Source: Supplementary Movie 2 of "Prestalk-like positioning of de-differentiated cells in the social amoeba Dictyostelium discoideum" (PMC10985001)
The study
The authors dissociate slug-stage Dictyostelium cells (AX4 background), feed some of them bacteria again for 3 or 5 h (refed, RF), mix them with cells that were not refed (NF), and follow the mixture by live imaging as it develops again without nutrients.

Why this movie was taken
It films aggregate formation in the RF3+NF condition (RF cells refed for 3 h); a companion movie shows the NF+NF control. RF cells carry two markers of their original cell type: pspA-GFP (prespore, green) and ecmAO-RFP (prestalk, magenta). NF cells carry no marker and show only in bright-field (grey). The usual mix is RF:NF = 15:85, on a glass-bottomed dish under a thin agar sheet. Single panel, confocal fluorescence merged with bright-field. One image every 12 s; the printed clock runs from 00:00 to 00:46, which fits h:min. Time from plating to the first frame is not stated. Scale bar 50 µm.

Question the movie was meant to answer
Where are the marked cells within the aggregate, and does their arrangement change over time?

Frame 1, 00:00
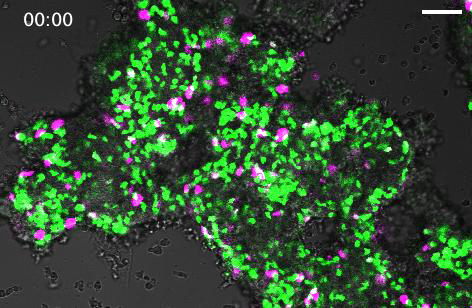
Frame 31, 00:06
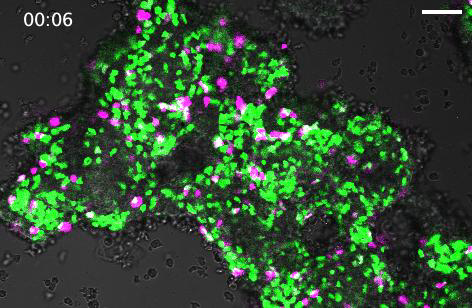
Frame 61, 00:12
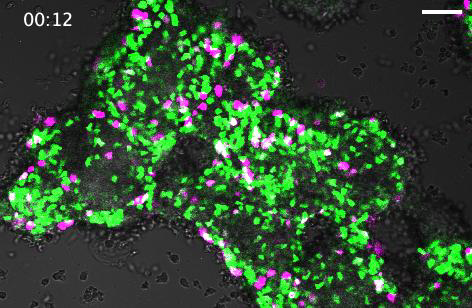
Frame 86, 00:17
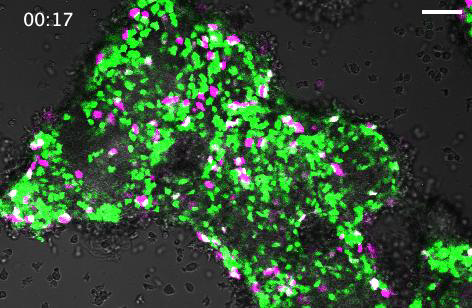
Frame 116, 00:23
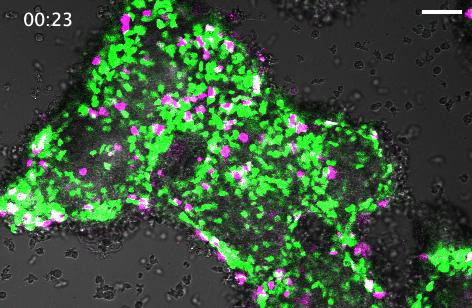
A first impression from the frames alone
Loose cells and the outer fringe are almost all unmarked, so the order is sparse core, refed rim, unmarked fringe. Frames: many single amoebae lie on the substrate and a grainy fringe surrounds every lobe throughout, yet sharp marked cells are very rare among them apart from a few ex-prestalk cells late. The tissue inside looks far more densely marked than the usual 15:85 mix would suggest. Inference: if unfed cells simply cohere best and take the core, loose stragglers should be enriched for refed cells, and the opposite is seen. There may be two unfed subpopulations (cohesive core, non-joining fringe), or refed cells may be recruited into masses unusually well. Caveats: the fringe may lie at another depth, some refed cells may lack detectable marker, and the actual mixing ratio here is not known.

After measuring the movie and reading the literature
Unmarked stragglers also surround the control aggregates
Almost no glowing refed cells are seen among the stragglers around this one aggregate, but a control movie without refed cells looks nearly the same and a later movie projected through depth does show refed stragglers, so the imaged slice probably misses many of them.

The first reader noticed that amoebae crawling round the aggregate, and a grainy fringe at its edge, carry almost no marker. It inferred two unfed populations, a core and a non-joining fringe, or unusually good recruitment of refed cells.

What is untested comes first. The deciding experiment, z-stacks from the surface in the first hour with constitutive labels, is not in these files, and the focal plane is not stated. Each condition here is one field.

The appearance is real. On frames spaced widely enough for the loose field to change, 0 of 211 loose objects were labelled, against about 14% expected from the usual mix. The outer 12 µm or so of the mass is nearly unmarked throughout, and label rises steeply inside it.

It is not specific to refeeding. In Movie S1, where nothing was refed, 5 of 445 loose objects were labelled (p=0.18 against Movie S2) and the bare fringe is the same. Its tissue is also 37-44% labelled, so dense label does not imply special recruitment; saturation inflates both. One difference remains: S1 has a labelled loose object in 23 of 47 frames, usually a single one, and S2 in 1 of 47.

Depth is the likeliest cause. The paper's RF3+NF z-stack shows green cells round the mound base at 0-10 µm and none there from 30 µm up. Movie S4, a projection of the same mixture, shows 40-43 green loose pieces per sampled frame, and 12-16 even beyond 60 px from the mounds. In Movie S2 a pink blur in the fringe is followed by a sharp magenta cell at about the same site (not tracked).

Several measurements go against this. The S1 section does catch a loose cell; loose objects in S2 show no haze; S4 is later and elsewhere; and its labelled share of the carpet falls from 8.5-12% near mounds to 4.5-8.4% far away, below the expected share. A strain effect, or early joining followed by later shedding, therefore stays possible.

The source paper reports more refed than unfed cells among terminal solitary amoebae, and Fig 2F-G shows refed stragglers of both origins. That is the reverse of the inference, as weak cohesion predicts, although the Fig S4 colour swap shows little change in its solitary-cell bars. Stragglers are well known, and nutritional state biases them (PMC4184345; PMC7081983).

Verdict: a real appearance, also present without refeeding, probably made largely by the optical section. Only the true first-hour composition of stragglers is open.

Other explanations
(a) Strain/selection or dead-cell effect, marked cells of either treatment joining better than the unmarked parent (about 20%). For: same deficit in NF+NF S1, 5/445. Against: refed green stragglers are plentiful in S4, Figs 2F and S3A. Test needed: swap labels early; Fig S2A swap shows bare fringe too but has marked NF at only 15%, so does not decide. 
(b) Early recruitment of refed cells, later shedding after rim sorting (about 12%). For: 0/211 in S2 early, common in S4 later; the paper sees sorting to rim, then base; S2 has fewer labelled loose frames than S1 (1/47 vs 23/47). Against: p=0.18 on spaced frames; S1 already has the deficit with no refed cells. 
(c) Two unfed subpopulations, core and non-joining fringe (about 5%). For: in NF+NF projection 14-17 magenta but 0-1 green loose pieces, so unfed stragglers are a biased sample; but this is the prestalk bias already plotted in Fig 2G. Against/untested: unfed cells here carry no type marker. 
(d) Marker loss: about 7% nonfluorescent at 3 h, too few. 
(e) Mix richer than 15:85 (unknown): not needed, since S1 tissue is 37-44% labelled by the same mask.

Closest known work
PMC10985001 (source, opened) is nearest: same mixture; reports refed cells over-represented among terminal solitary cells; does not count early stragglers. PMC4184345 (passages opened): up to 15% of starved cells stay out of aggregates and nutritional state biases which; differs in using first starvation, not reaggregating slug cells. PMC7081983 (passages opened): loners as heritable, signal-dependent partitioning affected by co-occurring strains; no refed cells. PMC7190356 (abstract only). Left as new: only the uncounted composition of stragglers in the first hour, which these movies cannot settle.

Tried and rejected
Label outside a closed marked envelope: circular, replaced by distance from the bright-field edge and object counts. Colour haze on loose cells as a depth test: none on loose objects, some in fringe; does not support the depth reading for the loose cells. Binomial tests per frame replaced by spaced counts, which are still one field per condition. First S4 carpet share (8.5-12%) included mound-edge label; repeated at larger distances it falls to 4.5-9%, weakening 'near the input share'. Dead loose cells: field decorrelates within minutes, so many are motile. Marker loss: Fig S5B. Movie S1 positive control: the same counter does find labelled loose objects (25 of 2,027 object-frames).

